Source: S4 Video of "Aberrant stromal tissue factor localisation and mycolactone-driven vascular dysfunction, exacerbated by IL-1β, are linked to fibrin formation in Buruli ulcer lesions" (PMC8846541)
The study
Buruli ulcer is a skin disease caused by Mycobacterium ulcerans and its toxin mycolactone. The authors examine vessels in patient skin biopsies and test how the toxin and inflammatory stimuli affect cultured human endothelial cells, including how well their monolayers act as a barrier.

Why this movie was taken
It is one of five live-imaging movies of primary human dermal microvascular endothelial cells (HDMECs), which were untreated or given DMSO solvent, mycolactone, IL-1β or LPS. Here the cells received 100 ng/mL IL-1β, a proinflammatory cytokine used as a comparison stimulus; no mycolactone is stated for this movie. Cells were plated overnight in a 24-well plate, treated, and filmed by brightfield in a zenCELL Owl incubator microscope. Single panel, no fluorescent marker. The printed clock runs from 00min to 23h:30min. The caption gives 30 min intervals, but the file has about 95 frames, which would fit about 15 min per frame; the true interval is unsure. A ruler in µm is printed at bottom left.

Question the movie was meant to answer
Does the appearance of endothelial cells change over about 24 h with IL-1β, and if so, how and when?

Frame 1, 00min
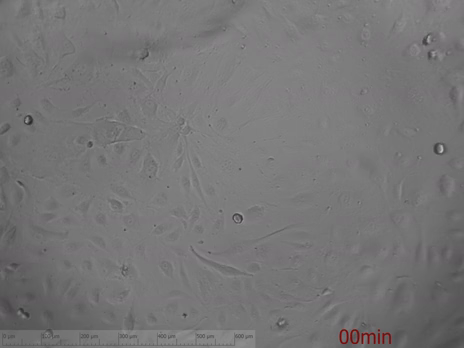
Human dermal microvascular endothelial cells normally line the skin's smallest vessels as a single thin sheet. VE-cadherin and tight-junction proteins join neighbours, and cortical actin supports those contacts, so the sheet holds back plasma while letting selected solutes and leukocytes cross. The experiment probes how a stimulus, labelled here as IL-1β, disturbs this resting state; the file of the companion mycolactone movie holds the same footage, so the label is not secure. In endothelium generally, IL-1β binds IL-1R1 and signals through MyD88 to NF-κB and MAP kinases, switching on adhesion molecules, cytokines and procoagulant genes; actin and junction remodelling can follow over hours.

At the clock's zero, the cells are attached and mostly well spread, so thin that brightfield shows little more than oval nuclei and the surrounding granular cytoplasm. Many are polygonal or broadly oval and closely packed, with few distinct borders, which suggests a near-confluent layer, although junctions and small gaps cannot be resolved. The layer is already mixed: a few cells are slender spindles, one roughly 180 µm long, and some extend long processes, so elongation later must be judged against this baseline. Scattered round, refractile cells lie among them; they could be dividing, poorly attached or dying. Any signalling just begun would not yet be visible as a shape change.

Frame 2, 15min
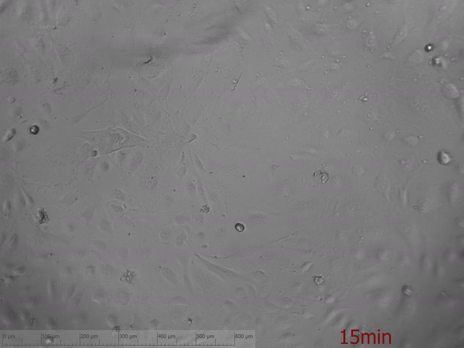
The endothelial layer has not reorganised in the first 15 minutes. The same large polygonal cells, oval nuclei and long processes can be matched between frames once a common shift of the whole field is discounted. The prominent spindle cell remains elongated but looks paler and less sharply edged. It may have flattened slightly, but a small focus change would look the same. In endothelium generally, IL-1β can trigger IκB loss and MAP-kinase activity within this time, while newly made adhesion and procoagulant proteins take hours, so a quiet sheet does not mean quiet signalling.

Several refractile round cells persist in place, showing no cleavage or respreading. A few irregular, grainy bodies now lie on the layer where none was evident before. They are probably loose or dying cells that drifted in and settled, although rapid blebbing of resident cells is possible. The printed clock supports 15-minute spacing for this step.

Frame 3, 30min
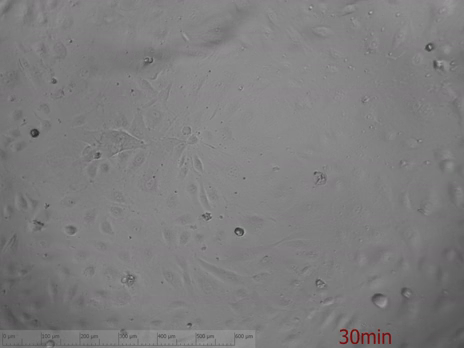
The endothelial sheet keeps its architecture at 30 minutes, while individual cells change state within it. The large polygonal cell with sharp edges, the long spindle and most flat neighbours keep their shapes, so no layer-wide elongation or retraction has begun.

Two smooth, rounded cells now stand out, one near the lower right and another among flat cells on the left, where no such cell was evident 15 minutes earlier. A flat cell can round up this quickly for mitosis by stiffening its cortical actin and loosening its adhesions, but neither shows cleavage, so detachment or a loose cell settling remains possible. Conversely, the refractile cell at the right margin has lost its sharp outline; it may have flattened, moved or left focus.

The grainy bodies stay roughly in place while their outlines change, consistent with blebbing, dying cells. Such scattered events cannot yet be attributed to IL-1β.

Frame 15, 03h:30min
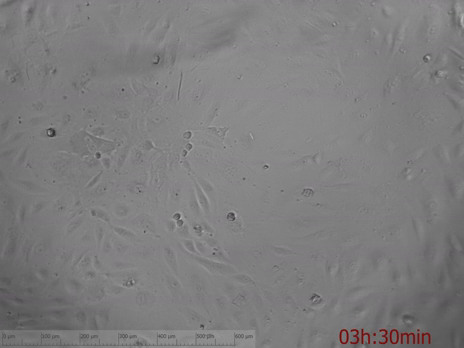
The endothelial cells are becoming more motile and somewhat more elongated, while the sheet stays largely intact. Between the large polygonal cell and the lower spindle, more neighbours now appear as tapered cells with distinct edges, and the polygonal cell has itself shifted and changed outline. This develops gradually over three hours, a pace that fits actin and junction remodelling and stimulus-driven gene expression. However, recent plating, ordinary migration or sharper focus could contribute, and no gap can be identified confidently.

Some cells are dividing. The smooth round cell on the left at 30 minutes becomes a pair by 45 minutes and has flattened by 1 hour, as expected of mitosis; the one at the lower right breaks into a compact group and flattens on the same schedule, probably also a division. Another cell, above the lower spindle, rounds by 3.25 hours and is paired by 3.5. By contrast, a small round cell near the centre has stayed compact since 45 minutes and a second joins it by 3 hours, so they are probably poorly spread cells rather than new daughters.

Blebbing need not mean death. The grainy body on the left, present at 15 minutes, stretches into a dark spindle by 45 minutes and flattens into the sheet by 1 hour. The grainy bodies on the right and two dark round cells persist without spreading, so they are more likely dead or poorly attached.

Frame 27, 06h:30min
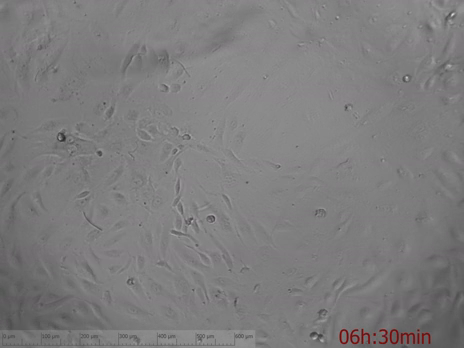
The endothelial cells are now clearly moving and elongating while still dividing, so three to six hours of the treatment have not stopped proliferation. One flat cell right of the large polygonal cell rounds up by 4.5 hours, shows a central dark band at 5 hours that is probably its metaphase chromosomes, and is split by a cleavage line at 5.5 hours; its daughters are flattening by 6 hours. The round pair above the lower spindle respread within half an hour, supporting the earlier reading of mitosis.

Below this division, cells keep exchanging neighbours and narrowing, and by 6.5 hours several spindles lie almost tip to tip in a chain. The polygonal cell loses its broad outline, leaving long, straight edges or processes. Actin and adhesion remodelling probably drives this, and the stimulus may promote it, but migration after plating could contribute. Many flat, broad cells remain, so the change is patchy, and loss of barrier cannot be judged.

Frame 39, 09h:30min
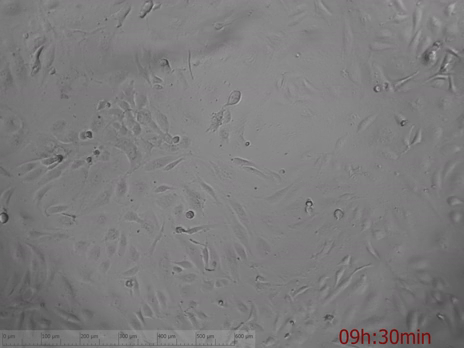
The endothelial cells keep migrating and dividing, but their elongation is reversible and has not yet become a stable alignment. The tip-to-tip chain of spindles seen at 6.5 hours loosens from about 7.5 hours, and by 9.5 hours its cells have dispersed among broader neighbours. A thin, curved process on the left stays taut until 7.75 hours, then collapses to a short hook by 8 hours, within one 15-minute step, as if an adhesion let go and actomyosin pulled it in. Meanwhile, compact cells gather above the left-centre flat cells, so local rearrangement goes both ways.

Paired round cells appear at several sites around 8.5 to 9 hours. The lower-left pair has lost its rounded form within half an hour, which favours mitosis. By contrast, the dark round cell near the centre never spreads and probably rides on moving neighbours.

Stimulus-driven actin and junction remodelling could promote this turnover of shape, but ordinary motility remains possible. Flat cells still cover much of the field, and no gap can be confirmed.

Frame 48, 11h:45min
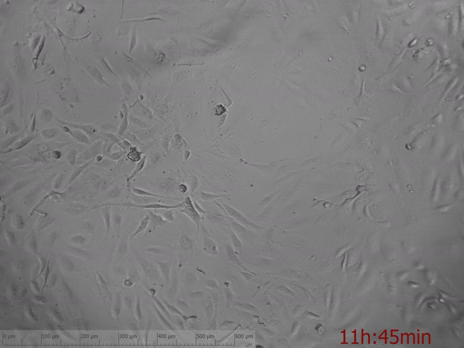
The endothelial cells are stretching into spindles again while division continues and some cells now appear to die. From 10.5 hours, cells below the central cluster sharpen and lengthen. By 11.75 hours one spindle or its process reaches over 200 µm to a newly spread triangular cell, with other spindles fanning out beyond. Actin-driven protrusion and pulling on neighbours probably power this. The triangular cell probably arose from a grainy, contracted cell beside the persistent dark round one, so contraction need not mean death.

The smooth oval cell above centre rounds by 10 hours, becomes a pair by 10.25 hours and flattens soon after. Two other round cells also become pairs, so the treatment has not blocked mitosis.

Meanwhile, a blebbing cluster appears near the left-centre cells by 10 hours, then condenses and never respreads. A second body blebs by 11.5 hours and shrinks within 15 minutes, suggesting apoptosis. The untreated and solvent layers of the same study stay largely flat at this age, so a stimulus probably contributes to the elongation; contracted, grainy bodies occur in those layers too, so death cannot be assigned to it. Broad cells remain common.

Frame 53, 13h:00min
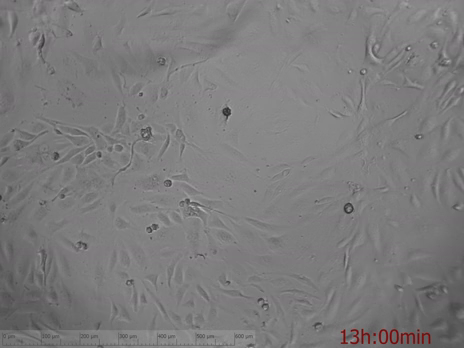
The endothelial cells are dividing at several sites while contracting their long extensions, so 13 hours of the treatment has not shut down the cell cycle. Near the left-centre cluster, a smooth round cell seen at 12 hours splits by 12.5 hours, and its daughters have flattened 15 minutes later. Below the long spindle, a tapered cell rounds by 12.25 hours and becomes a pair by 13 hours; other round cells also become pairs, which strengthens the case for mitosis.

The long spindle shortens from its far end and is lost by 13 hours. The triangular cell first stretches a process downward, then contracts into a grainy mass with rounded bulges. Actomyosin pulling against weakening adhesions probably drives both; blebbing death is possible for the triangular cell. The body near the upper centre condenses and stays dark, favouring death, whereas a branched cell on the right contracts into a smooth sphere whose fate is unclear. Spindles remain transient among broad cells.

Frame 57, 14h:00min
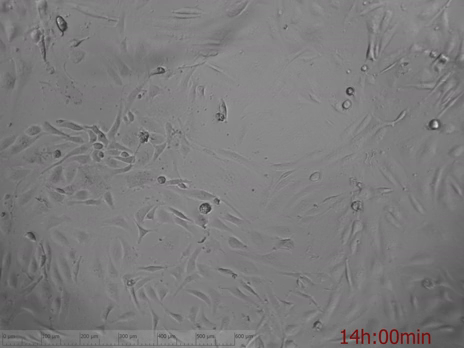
The endothelial cells continue to divide and respread quickly, and their blebs can also retract, so a lumpy contour alone does not mean death. The round pair below the central cells has flattened by 13.5 hours, and the probable daughters become pointed and star-shaped by 13.75 hours, likely through renewed adhesion and actin-driven protrusion. Above the smooth sphere on the right, a long, thin cell gives way to two round cells by 13.75 hours, probably another mitosis. The sphere itself turns lobed at 13.5 hours and is a smaller, grainy, still compact body at 14 hours; it neither cleaves clearly nor respreads, which favours injury.

The grainy former triangular cell draws into a lobed mass at 13.5 hours, leaving a stalk that then disappears, and becomes a nearly smooth sphere by 14 hours. Cortical actomyosin probably pulls the blebs back in; entry into mitosis and early death both remain possible. The left-centre body stays lobed, still favouring death. The dark upper-centre body lies against a slender cell and becomes less compact by 14 hours, so respreading or contact with that neighbour weakens my earlier death reading.

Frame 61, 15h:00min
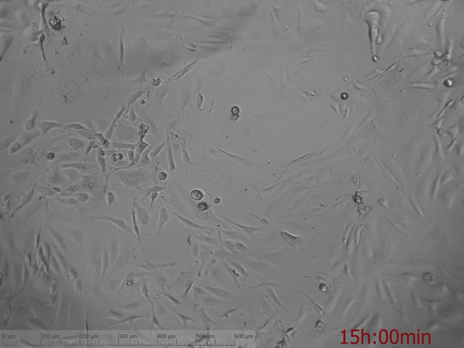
The endothelial cells continue to divide and elongate, but some are now more clearly dying. In the left-centre cluster, one cell is round by 14.75 hours and paired by 15 hours. The oval cell below centre rounds by 14.25 hours and gives flattening daughters by 14.75, while a round cell to its right pairs and flattens within about half an hour. A star-shaped probable daughter from the earlier division draws out into a spindle of about 100 µm, so newly divided cells help supply the elongated population.

The slender cell and dark upper-centre body become one blebbing mass by 14.25 hours, then condense into two compact pieces. This restores my earlier death reading, and apoptosis is likely. The former triangular cell stays round, shrinks slightly and never cleaves, which now argues against mitosis. Beside it, a spindle contracts to a teardrop, then a smooth sphere, within half an hour; mitotic entry or detachment could explain this. Broad cells persist, and no role for IL-1β can be isolated.

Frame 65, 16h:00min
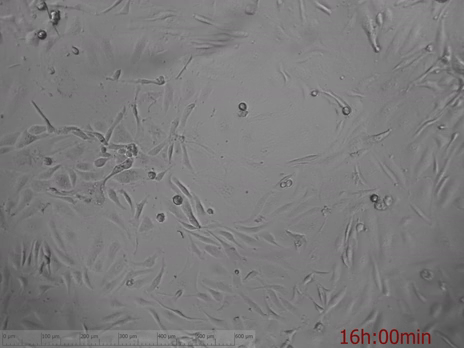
The endothelial cells keep dividing, and newborn cells pass straight into the elongated population. The smooth sphere below centre, which I left open between mitosis and detachment, was mitotic: it splits by 15.25 hours, its daughters begin to flatten by 15.75, and slender cells occupy the site by 16 hours, joining a loose bundle of roughly parallel spindles. A second round cell right of centre becomes a pair between 15.75 and 16 hours, and another near the lower right pairs at 15.5 and loses its round form soon after.

Elongation still reverses quickly. On the left, a star-shaped cell draws a process into a straight spike by 16 hours, while a slender spindle above the cluster shortens to a compact body within 15 minutes, probably as adhesions release under actomyosin tension. The lobed left-centre body settles against a neighbour without respreading, which favours death. Local spindle bundles are forming, but broad cells persist and barrier function cannot be judged.

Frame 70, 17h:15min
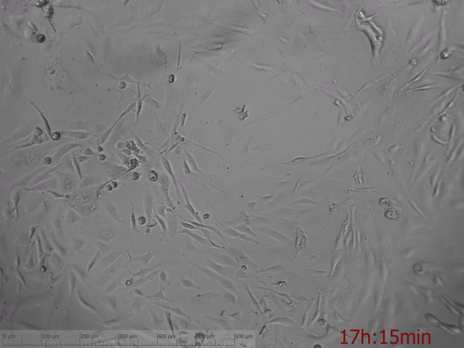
The endothelial cells are still dividing at 17 hours, while contraction and death add other round cells to the layer. In the left-centre cluster, an oval cell rounds by 16.25 hours and forms an irregular pair by 16.75; one likely daughter is already pointed by 17.25. Below it, a round cell at 17 hours is paired 15 minutes later. Near the lower edge, another rounds by 16.5, pairs by 16.75 and flattens within the next half-hour.

The chain beside the straight spike contracts into a grainy mass by 16.5 hours, then a smooth sphere by 17, probably as actomyosin draws in blebs; mitotic entry remains possible. The condensed upper-centre body breaks abruptly into a lobed cluster at 16.5 hours and stays so, strengthening the case for apoptosis. A round cell beside the spindle bundle turns mottled without cleaving, favouring injury.

The bundle strings out lengthwise, while a thick cell at the upper right broadens. Elongation therefore remains local, and IL-1β's contribution unresolved.

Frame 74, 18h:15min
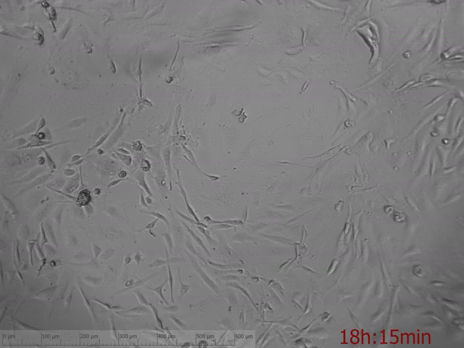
A large, flat endothelial cell collapses within about half an hour, while its neighbours keep dividing. This granular cell, below the left-centre cluster, draws inward by 17.5 hours and is a dark, blebbing mass by 17.75. It stays heavily blebbed at 18 hours, then becomes a more compact, still grainy ball at 18.25. Apoptosis is likely, with actomyosin driving the blebs. However, bleb retraction and rounding have preceded recovery here before, so death is not proven.

To its right, a round cell pairs by 17.5 hours; its lobed products lose their rounded form by 18.25. Below, another cell is round at 17.75 and gives two small, flattening daughters by 18.25, so division persists.

The sphere beside the straight spike has not cleaved, and the spike is gone by 18 hours, making mitosis less likely. A broad cell near the spindle bundle narrows into a branched form. Shape turnover remains local, and IL-1β's contribution cannot be separated.

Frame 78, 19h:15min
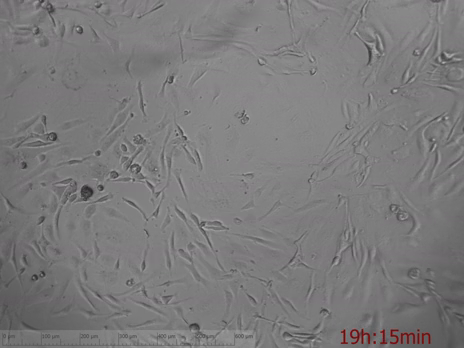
The collapsed endothelial cell is now probably dying rather than recovering. Its blebs smooth out by 18.5 hours, and it condenses into a darker, smaller ball by 19.25 without respreading; in apoptosis generally, blebbing gives way to shrinkage like this. Its neighbours stay motile, and several slender cells crowd around it by 19 hours, perhaps using the vacated substrate.

Blebbing alone still does not predict fate. On the left, a tapered cell becomes lobed at 18.5 hours, but 15 minutes later a smooth, curved cell occupies the site, suggesting recovery. Near the lower left, a beaded cell contracts into a small sphere by 18.5 hours and neither divides nor respreads, which favours injury or detachment.

The two small daughters become pointed by 18.5 hours, and by 19 hours one is probably a slender spindle. More spindles also sharpen in the upper centre and right, so elongation is spreading beyond the earlier bundle. The untreated and solvent layers stay mostly flat and broad at this age, so ordinary migration after plating is an unlikely sole cause.

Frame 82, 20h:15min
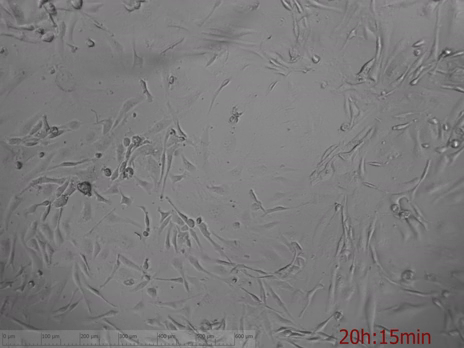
The endothelial cells keep crawling and pulling on one another, with elongation partly produced by trailing tails that later contract or tear away. Below the collapsed cell, one spindle draws out a thin tail from 19.5 hours. By 20 hours its body is triangular, and 15 minutes later it is compact and star-shaped, with the straight tail apparently left behind. Actomyosin probably pulled the body forward faster than its rear adhesions released.

Below the spindle bundle, the star-shaped cell bends into a curved, tip-to-tip chain by 20.25 hours, so local cords still form; earlier ones loosened, so this need not last. Two rounded bodies also appear among the bundle's spindles by then, with fate unclear. Near the lower left, a pale cell is round by 19.75 hours and flatter by 20.25 without visible cleavage, so division cannot be assumed.

The collapsed cell stays dark and unspread, supporting death. Broad cells persist, and IL-1β's contribution remains unresolved.

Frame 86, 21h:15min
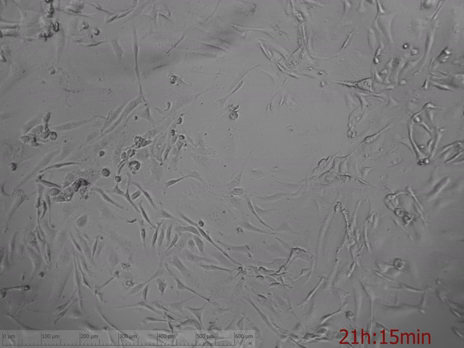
The dark, collapsed endothelial cell breaks apart after two hours as a compact ball, which makes recovery very unlikely. It is still intact at 20.5 hours, but a pale, granular lobe spills from it by 20.75, leaving a dark crescent that becomes an irregular mass by 21.25. Apoptosis followed by loss of membrane integrity probably explains this. Neighbours press against the remains, though engulfment cannot be shown.

Meanwhile, nearby cells stay motile. The straight tail left by the star-shaped cell fades without its body and is gone by 20.75 hours, supporting a torn-off retraction fibre. Just below, a cell is round at 21 hours and appears split 15 minutes later, probably by mitosis.

Linkage is also growing. Above the left-centre cells, two slender cells or their processes meet in a thin strand of roughly 170 µm, and the curved cord becomes beaded at 20.75 hours but re-extends. On the right, elongated cells form a loop, which may surround a gap or a very flat cell. IL-1β's contribution remains unresolved.

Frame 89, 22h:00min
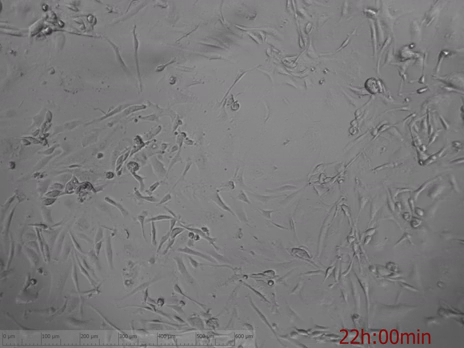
The endothelial cells are pulling apart links they had just made, so cords remain temporary at 22 hours. The thin strand above the left-centre cells holds until 21.75 hours, then loses its lower attachment, leaving a separate spindle. The curved cord loses its far end by 21.5 hours, when a smooth round cell occupies the site; 15 minutes later it is oval and flatter. Actomyosin contraction followed by renewed adhesion probably explains this, as no cleavage is seen. The loop on the right breaks into spindles, some within its former centre, which weakens the case for a lasting gap there.

At the upper right, a triangular cell collapses by 21.5 hours into a large, grainy sphere that persists, its fate unclear. Division continues: in the spindle bundle, a round cell at 21.75 hours is paired by 22 hours, and the earlier split cell gives way to slender cells, favouring mitosis.

The broken cell's remains persist, with compact and slender neighbours packed alongside. IL-1β's contribution stays unresolved.

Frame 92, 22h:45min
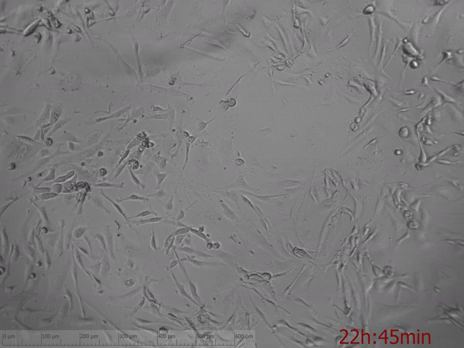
The endothelial cells again show that collapse is not commitment to death: the large, grainy sphere at the upper right respreads. It loses its round outline by 22.25 hours, extends stubby processes by 22.5, and by 22.75 is an irregular body with a drawn-out stalk toward the beaded cells below. Renewed adhesion and actin-driven protrusion probably explain this.

Nearby, contraction continues. A spindle shortens to a compact body within 15 minutes, and a small dark sphere lies there by 22.75 hours; a cell at the former loop's edge rounds into a smooth sphere. Neither divides, so mitosis, injury and detachment remain open. Other spindles there draw together into a V-shaped cord.

In the spindle bundle, the pair I called divided at 22 hours looks like one round cell at 22.25 and a pair again from 22.5. Division may therefore have come later, or two cells overlapped. The broken cell's remains persist, and IL-1β's contribution stays unresolved.

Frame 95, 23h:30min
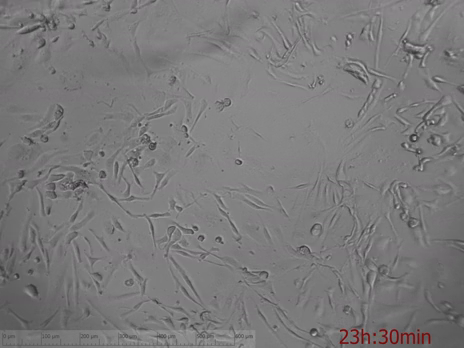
The endothelial cells end the movie still making and breaking links, with division, contraction and cell injury side by side. Left of centre, spindles join end to end into a chain of roughly 200 µm. On the right, the respread cell narrows, then separates from its beaded neighbours by 23.5 hours and becomes crescent-shaped. Below it, dark, rounded bodies cluster along the V-shaped cord at 23 to 23.25 hours, and the cord's left arm is broken up by 23.5. Actomyosin pulling on weakening contacts probably drives this, with cell death possible.

An upper-right spindle rounds by 23 hours and gives small, separate bodies by 23.5, probably daughters, though fragmentation is possible. The spindle-bundle pair moves apart without flattening, which weakens my division reading.

By the end, the treated cells include many spindles and fewer obvious polygons, whereas the untreated and solvent layers stay largely flat, so the elongation goes beyond culture time or solvent. Which stimulus caused it stays open, because the companion mycolactone file holds the same footage, and in other HDMEC cultures mycolactone elongated about half the cells by 24 hours (PMC11801798). Barrier loss is not shown.

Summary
Dermal microvascular endothelial cells normally form a thin sheet in which VE-cadherin junctions and cortical actin balance contractile tension. In endothelium generally, IL-1β acts through NF-κB and MAP kinases, with remodelling following over hours.

Here a mostly flat, near-confluent layer, already containing some spindles, kept its architecture through 30 minutes. Cells became more tapered and motile by 3.5 hours, and spindles formed a chain by 6.5, which had dispersed by 9.5. Elongation returned from 10.5 hours; by 15 hours slender cells were common, and by 20 hours they dominated many areas as bundles and short-lived cords. Automated counts of sharp-edged, elongated bodies rose from about 4 at 30 minutes to 14 at 6.5 hours, 43 at 15 and 58 at 20.25, then eased to about 50. Individual spindles repeatedly shortened, probably through actomyosin pulling against changing adhesions.

Division continued throughout, from pairs at 45 minutes and clear cleavage at 5.5 hours to probable mitoses as late as 21 to 23.5. Some cells blebbed and condensed, probably by apoptosis; one collapsed at 17.75 hours and broke apart near 20.75. Others recovered.

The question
Partly answered. The appearance of the treated cells does change: broad, flat, poorly outlined cells give way to many sharp-edged spindles, with cords and rounded or blebbing cells among them. The change is gradual and patchy. It is absent at 30 minutes, detectable by 3.5 hours, clear but locally reversible by 6.5 to 9.5, widespread by 15 and strongest at about 19 to 21.5. Comparing 00min with 15h and 20h:15min shows it best. Early frames look softer, but compact round bodies are detected in similar numbers throughout, so focus alone does not explain the rise.

The untreated and solvent movies, one field each, stay largely flat, with at most about 8 and 14 elongated bodies in sampled frames, so the change goes beyond time in culture. LPS also stays flat. However, the movie filed for mycolactone shows this same footage, frame for frame, so the files alone cannot tell whether these cells received IL-1β or mycolactone. In HDMECs elsewhere, mycolactone elongated cells from about 8 hours and roughly half by 24 (PMC11801798); in HUVECs IL-1β alone disrupted contacts and gave some spindle-shaped cells, but over days (PMC6869467). Attribution to IL-1β needs the original recordings. Brightfield also cannot establish barrier loss.

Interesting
1. Collapse does not predict fate. A grainy, contracted cell at 15 minutes had flattened into the sheet by 1 hour, and a grainy sphere at the upper right, present from 21.5 hours, respread by 22.75, whereas the cell that collapsed at 17.75 broke apart. Contraction may be a reversible state separate from apoptosis. Confidence is moderate; filming a caspase-3/7 reporter with a membrane-impermeant dye, with and without ROCK inhibition, would test it.

2. Newly divided cells often became slender, as around 15 and 16 hours. Rounding may reset adhesions, so that daughters respread as spindles instead of rejoining the sheet. Confidence is low to moderate, since tracking was by eye; nuclear-label lineage tracking, with division blocked in parallel, would show whether elongation needs mitosis.

3. Spindles linked into cords that broke within hours, including the 20.25-hour cord and the strand lost by 22. Cells may be attempting network assembly with weak contacts, or merely colliding. Confidence is high that links are transient, low on the cause; live VE-cadherin and actin imaging, with IL-1β and mycolactone in separately labelled wells, would distinguish these.

